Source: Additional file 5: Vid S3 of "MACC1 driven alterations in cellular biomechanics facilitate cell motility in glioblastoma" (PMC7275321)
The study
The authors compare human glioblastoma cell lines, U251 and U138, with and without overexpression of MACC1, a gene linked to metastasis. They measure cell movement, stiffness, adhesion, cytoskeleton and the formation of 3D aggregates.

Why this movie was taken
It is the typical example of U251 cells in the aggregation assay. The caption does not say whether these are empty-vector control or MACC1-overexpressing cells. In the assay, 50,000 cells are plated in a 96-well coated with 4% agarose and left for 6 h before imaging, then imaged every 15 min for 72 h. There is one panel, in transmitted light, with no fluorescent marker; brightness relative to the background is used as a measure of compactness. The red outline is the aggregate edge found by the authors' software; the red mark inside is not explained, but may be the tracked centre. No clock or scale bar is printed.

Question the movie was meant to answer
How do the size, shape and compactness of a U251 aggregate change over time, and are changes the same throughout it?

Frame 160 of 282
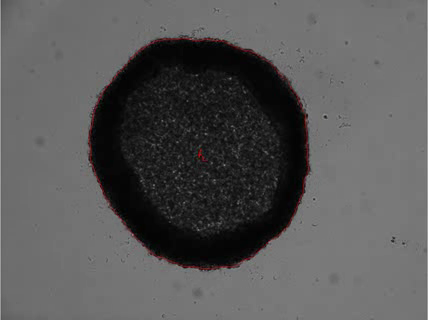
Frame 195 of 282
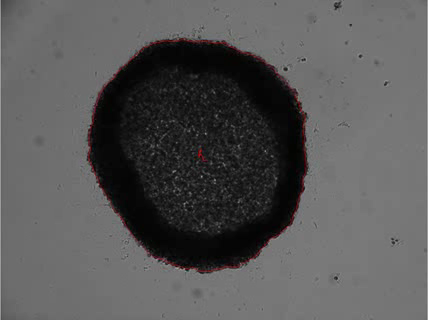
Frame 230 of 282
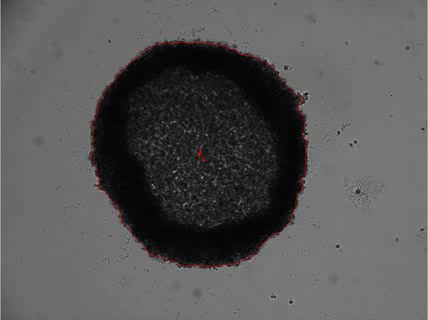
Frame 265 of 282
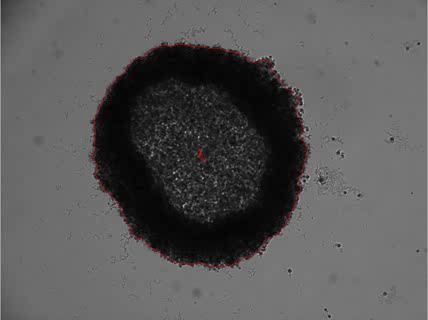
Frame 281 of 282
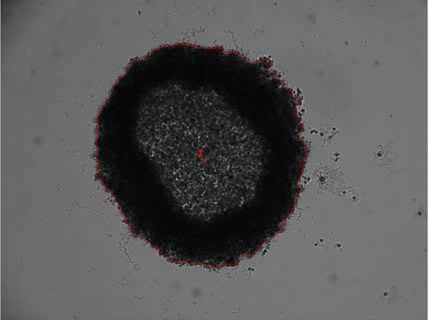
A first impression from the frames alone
A sharp border advances over stationary grains, which could be the lip of a closing cup. Seen: after about frame 180 the border moves inward while bright grains ahead of it keep their places and stay sharp until they are covered. The outer margin barely moves. Inference: the notes favour cells packing or deepening in place. An untested alternative is that the sheet has curled into a bowl whose thick rim now overhangs its floor, so the lip slides across cells that do not move. Either a recruitment front or a closing cup would differ from ordinary spheroid compaction, and a closing cup would finally enclose a cavity or a thin floor.

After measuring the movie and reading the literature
Dark rim spreads over cells that stay put
In one clump of brain-tumour cells, the dark outer rim spreads inward for a day while the visible specks in front of it hardly move, so the visible centre is not being squeezed inward; whether the rim is thickening, casting a shadow or closing like a cup cannot be told from this flat view.

The test that would separate a closing cup from a thickening rim, a view in depth, cannot be run on this flat movie. What follows establishes motion, not cause.

A U251 aggregate on agarose becomes a dark rim round a paler, granular core. Late in the movie the inner border advances over grains that hardly move. Between frames 181 and 279 it advances at least 5 px in 36 of 36 angular sectors (median 16.9 px), and in all 36 it moves over three times as far as the grains ahead. Grains are within 2 px of their start in 23 of 36 sectors; 12 of the rest drift outward, only one inward. The tracker recovers an artificial shift and sees earlier motion, and the core brightens as it shrinks, so codec freezing and thresholding do not explain it.

Two parts of the first description need trimming. The outer margin does move, a median 5.25 px inward, and strict stillness of both margin and grains holds in only 3 of 36 sectors. And grains keep place but were not shown to stay sharp until covered.

The effect is not general. In the MACC1 panel 14 of 36 sectors combine advance with grains within 2 px; in the empty-vector panel none do, and grains drift outward as the aggregate re-expands. U138 aggregates darken throughout.

There is an earlier phase. At frames 81-141 core grains flowed outward to the rim while the inner border came in. The two Vid S4 panels have outward episodes too, at other times.

I slightly favour thickening at the inner edge, because the border outruns the rim texture behind it and no velocity jump is resolved. Evidence against is real: rim texture near the border moves inward faster than texture farther out, as a lip or recruited sheet would; mean rim brightness rises; and in the MACC1 panel grains fade as if simply shaded. Rim pixels are almost black, so these velocities are weak. A cup lip or the shadow of a taller rim remains possible.

The paper reports outside-in aggregation and plots rim share; I found no internal motion or side view in the parts read. In the nearest curling study, thick multilayer sheets stayed flat, a mild argument against a cup. What remains new is small: in one aggregate, partly in a second, late rim growth does not carry the visible core inward.

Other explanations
1. Lip of a closing bowl, or a recruitment sheet, sliding over a still floor (about 25%). FOR: 36 of 36 sectors have the border moving >3 times the grains; rim texture near the border moves inward; MACC1 fading like plain shade (0.60 v 0.63). AGAINST: border outruns rim texture; no resolved velocity jump; grain pattern lost in the main movie beyond the imperfect control; absent in the EV aggregate. No depth data: neither shown nor excluded.
2. Shadow of a taller rim through an oblique condenser cone (about 20%; can combine with thickening). FOR: grains keep position, soft border, MACC1 fading. AGAINST: main-movie pattern loss; inward motion of rim texture. Not excluded.
3. Codec freeze, drift, focus or threshold artefact (under 5%). AGAINST: tracker sees earlier motion and a synthetic shift; partial repeat in a separately encoded movie; core brightening opposes the advance.
4. Inward squeezing of the visible core (under 5% for the main movie, late): inward grain drift >2 px in only 1 of 36 sectors. In the MACC1 panel 12 of 36 do drift inward, so this is not excluded there.

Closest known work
PMC7275321 (source, opened): nearest; same rim and its growing share. Left as new: only the kinematics, i.e. late rim advance over a near-stationary visible core in 1 of 3 U251 aggregates (partly in a second), and earlier outward core flow. PMC5931581 (opened): HCT-116 sheets curl at their edges toward the centre and close within 24 h; same geometry as the proposed cup. Differs: detached, dispase-treated, shaken sheets; thick multilayers there did not curl but stayed flat, a mild argument against a cup. PMC6023212 (opened): bright-field time-lapse of microspheroid formation using outline features; no rim front in the passages read. PMC5620055 (abstract only): doughnut-shaped aggregates in liquid marbles; different cause. Ten title-and-abstract searches found no inward rim border over still core grains; this is not proof of absence.

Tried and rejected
Grain-fading test between cup or shadow and thickening: conflicting answers (main: pattern lost; MACC1: plain dimming) and an imperfect JPEG control, so not used to decide (the MACC1 half of a check crashed and was redone). Border versus outer-edge advance by angle: correlation -0.29, uninformative. Chained tracking in the late MACC1 panel: 25 covered patches, IQR -4.05 to +0.51, too loose. My own earlier reading that the late rim in the main movie is radially compressed: dropped, its velocity profile shows the opposite over most of the rim. Physical scale: no scale bar, distances left in pixels.

